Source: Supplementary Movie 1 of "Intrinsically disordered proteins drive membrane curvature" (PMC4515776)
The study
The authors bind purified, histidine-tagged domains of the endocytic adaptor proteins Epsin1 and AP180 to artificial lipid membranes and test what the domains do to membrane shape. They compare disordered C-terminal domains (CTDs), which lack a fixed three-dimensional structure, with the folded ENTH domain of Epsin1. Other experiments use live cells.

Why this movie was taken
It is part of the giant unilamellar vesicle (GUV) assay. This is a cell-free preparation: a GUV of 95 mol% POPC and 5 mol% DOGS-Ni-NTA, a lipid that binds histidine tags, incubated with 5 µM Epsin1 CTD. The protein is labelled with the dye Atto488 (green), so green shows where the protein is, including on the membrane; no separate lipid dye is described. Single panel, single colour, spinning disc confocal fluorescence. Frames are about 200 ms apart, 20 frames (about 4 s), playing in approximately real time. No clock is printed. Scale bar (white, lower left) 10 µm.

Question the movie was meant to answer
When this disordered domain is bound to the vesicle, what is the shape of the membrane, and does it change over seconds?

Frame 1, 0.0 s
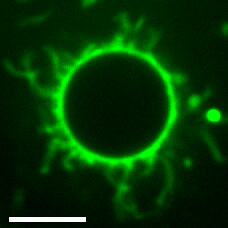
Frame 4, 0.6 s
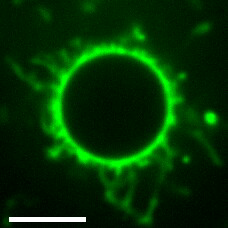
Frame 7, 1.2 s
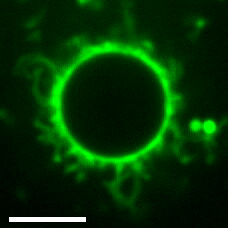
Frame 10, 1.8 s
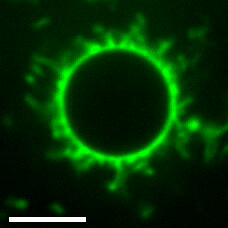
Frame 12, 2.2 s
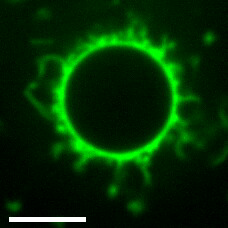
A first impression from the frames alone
A nearly bare arc of the coated membrane acquires a fringe of short spikes within 4 s. Seen: at 0.0 s this arc is a thin, mostly smooth coated rim with about one clear bump. From about 1.6 s it is rougher, and at 2.8 to 3.4 s it carries several stubs along the same flank. Established: tubule roots can move in a fluid bilayer, and a vesicle can rotate. Inference: this could be new tubules forming, which the notes left open because onset was not filmed. It could equally be roots spreading from the crowded flanks, vesicle rotation, or focus moving toward the widest section, which is favoured by the slight widening of the section. The bare arc itself is puzzling, since it is coated with protein at much the same displayed brightness. It would mean that bound protein alone does not set where tubules stand.

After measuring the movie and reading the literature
Bare arc in frame 1 mostly fills by frame 2
On the one vesicle filmed, a stretch of membrane that looks bare in the first frame already shows extra spikes 0.2 seconds later and only a weak, unproven rise after that, which fits the ordinary motion of existing tubules but cannot be proved from a single optical slice.

The test that would settle the cause, following tubule roots in fast volumes with a lipid dye, cannot be run: there is one vesicle, one plane and one protein dye. What follows holds for that vesicle.

A giant vesicle coated with the disordered Epsin1 domain carries outward tubules. The first reader saw a nearly bare right flank gain a fringe of spikes over 4 s.

Frame 1 is indeed sparse there: one stub in 90 degrees and, at the main setting, an 82 degree gap against 30-51 degrees later. This is the largest gap of the movie in 15 of 25 measurement settings, mostly those away from the rim. It is not fully bare, since three low bumps lie close to the rim, and equally sparse windows occur elsewhere on the rim in five later frames at a stricter threshold.

The main filling is fast. The count goes from 1 to 3 between frames 1 and 2, 0.2 s apart, and then stays between 3 and 5. A slower rise is weak. The trend is positive in all 25 settings, but they share the same pixels; 6 reach nominal p below 0.05, and 2 do so without frame 1. None beats a time-shift null, which has low power, and other windows on the rim rise as much. Edge roughness of the arc does not rise. The count does find three artificial stubs.

Peaks come and go everywhere, 12 gained and 9 lost in the arc, 35 and 35 elsewhere, and the pattern fades in about 0.6 s. This fits existing tubules waving and sliding through a thin slice, which I put at about 70%. That step is inferred. Sliding from neighbouring flanks has some support. Focus changes little when the gap closes, though a slow contribution is possible. A few new tubules are not excluded.

The idea that protein alone does not set tubule position is untested, since rim brightness is partly at the display ceiling.

The paper calls the tubules dynamic and fluctuating, and the assay legend gives 10 minutes before observation. Figure 1i looks by eye like frame 1 turned by 90 degrees, smooth arc included. Supplementary Figure 2 shows other vesicles with smooth arcs. I-BAR tubes are reported to diffuse into focus, with roots mobile at low but fixed at high protein density. The other two movies cannot test this.

Conclusion: a sparse first frame, probably ordinary tubule motion, of low interest.

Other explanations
New tubules forming on the arc: test needed, roots followed in a volume; not possible here. For: weak positive trend, 12 gained against 9 lost. Against: one-frame step, no trend beyond the time-shift null, other windows rising as much. About 6%.
Redistribution of roots from neighbouring flanks: for, rest-of-rim count falls from 13.4 to 11.4 (first and last five frames) and arc versus rest is anticorrelated, rho -0.38, p 0.10; upper-left roughness falls, rho -0.64, p 0.002. Against: the rest-of-rim fall is absent in 5 of 25 settings, all at low prominence in the inner shells, where it is flat or slightly up. Not separable from the best explanation. About 12%.
Focus shift: inner radius 52.0 px in frame 1, minimum 51.3, maximum 53.6. Radius against arc count rho 0.33, p 0.15; inner-edge sharpness against count rho 0.17, p 0.47. Radius (52.05 to 52.00) and edge slope (38.9 to 38.3) barely change when the gap closes. A contributor to the slow part remains possible. About 8% as main cause.
Rigid rotation in the plane: frame-to-frame shifts 0 to 2.5 deg of changing sign, mean-correlation peak at 0. A local gap drifts from about -22 to -33 deg, so some regional sliding occurs. Out-of-plane rotation is untestable. About 4%.
Bleaching, saturation, splicing: no repeated frames (differences 7.9-11.0), interior background falls 20.7 to 12.9. Falling haze could help faint late stubs pass a low threshold, which is where the trend is strongest; untested.

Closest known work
Nearest opened: PMC4956757, I-BAR nanotubes in GUVs. Same: tubes on a GUV diffuse transiently into the focal plane; at low protein density the roots move freely around the vesicle. Differs: inward tubes, BAR protein; at high protein density roots are immobile, which speaks against assuming free roots on this crowded vesicle.
PMC4270758 (opened): Atg8-PE on GUVs gives external protrusions and strongly fluctuating tubes. Differs: enzymatic coupling; no root counts in the passages read.
PMC4515776 (source): same movie, called dynamically fluctuating.
PMC9704533 and PMC6081385: abstracts only, not opened.
Left as new: only a per-arc count on one vesicle.

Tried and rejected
Peak counts at 6-9 px were too close to the bright rim, with no count trend in the arc's 30 deg bins; mean brightness there rises at 0-30 deg (rho 0.48, p 0.03) and falls at -30 to 0 (rho -0.60, p 0.005). My first draft claimed that there was no clear trend and that frame 1's gap was unique; the 25-setting check shows that both were too strong, so they are narrowed. The precursor test is biased by the way gains are selected. Global rotation: no consistent turn. Movie 2 could not be unwrapped. The figure file could not be reached for registration (a check returned nothing).

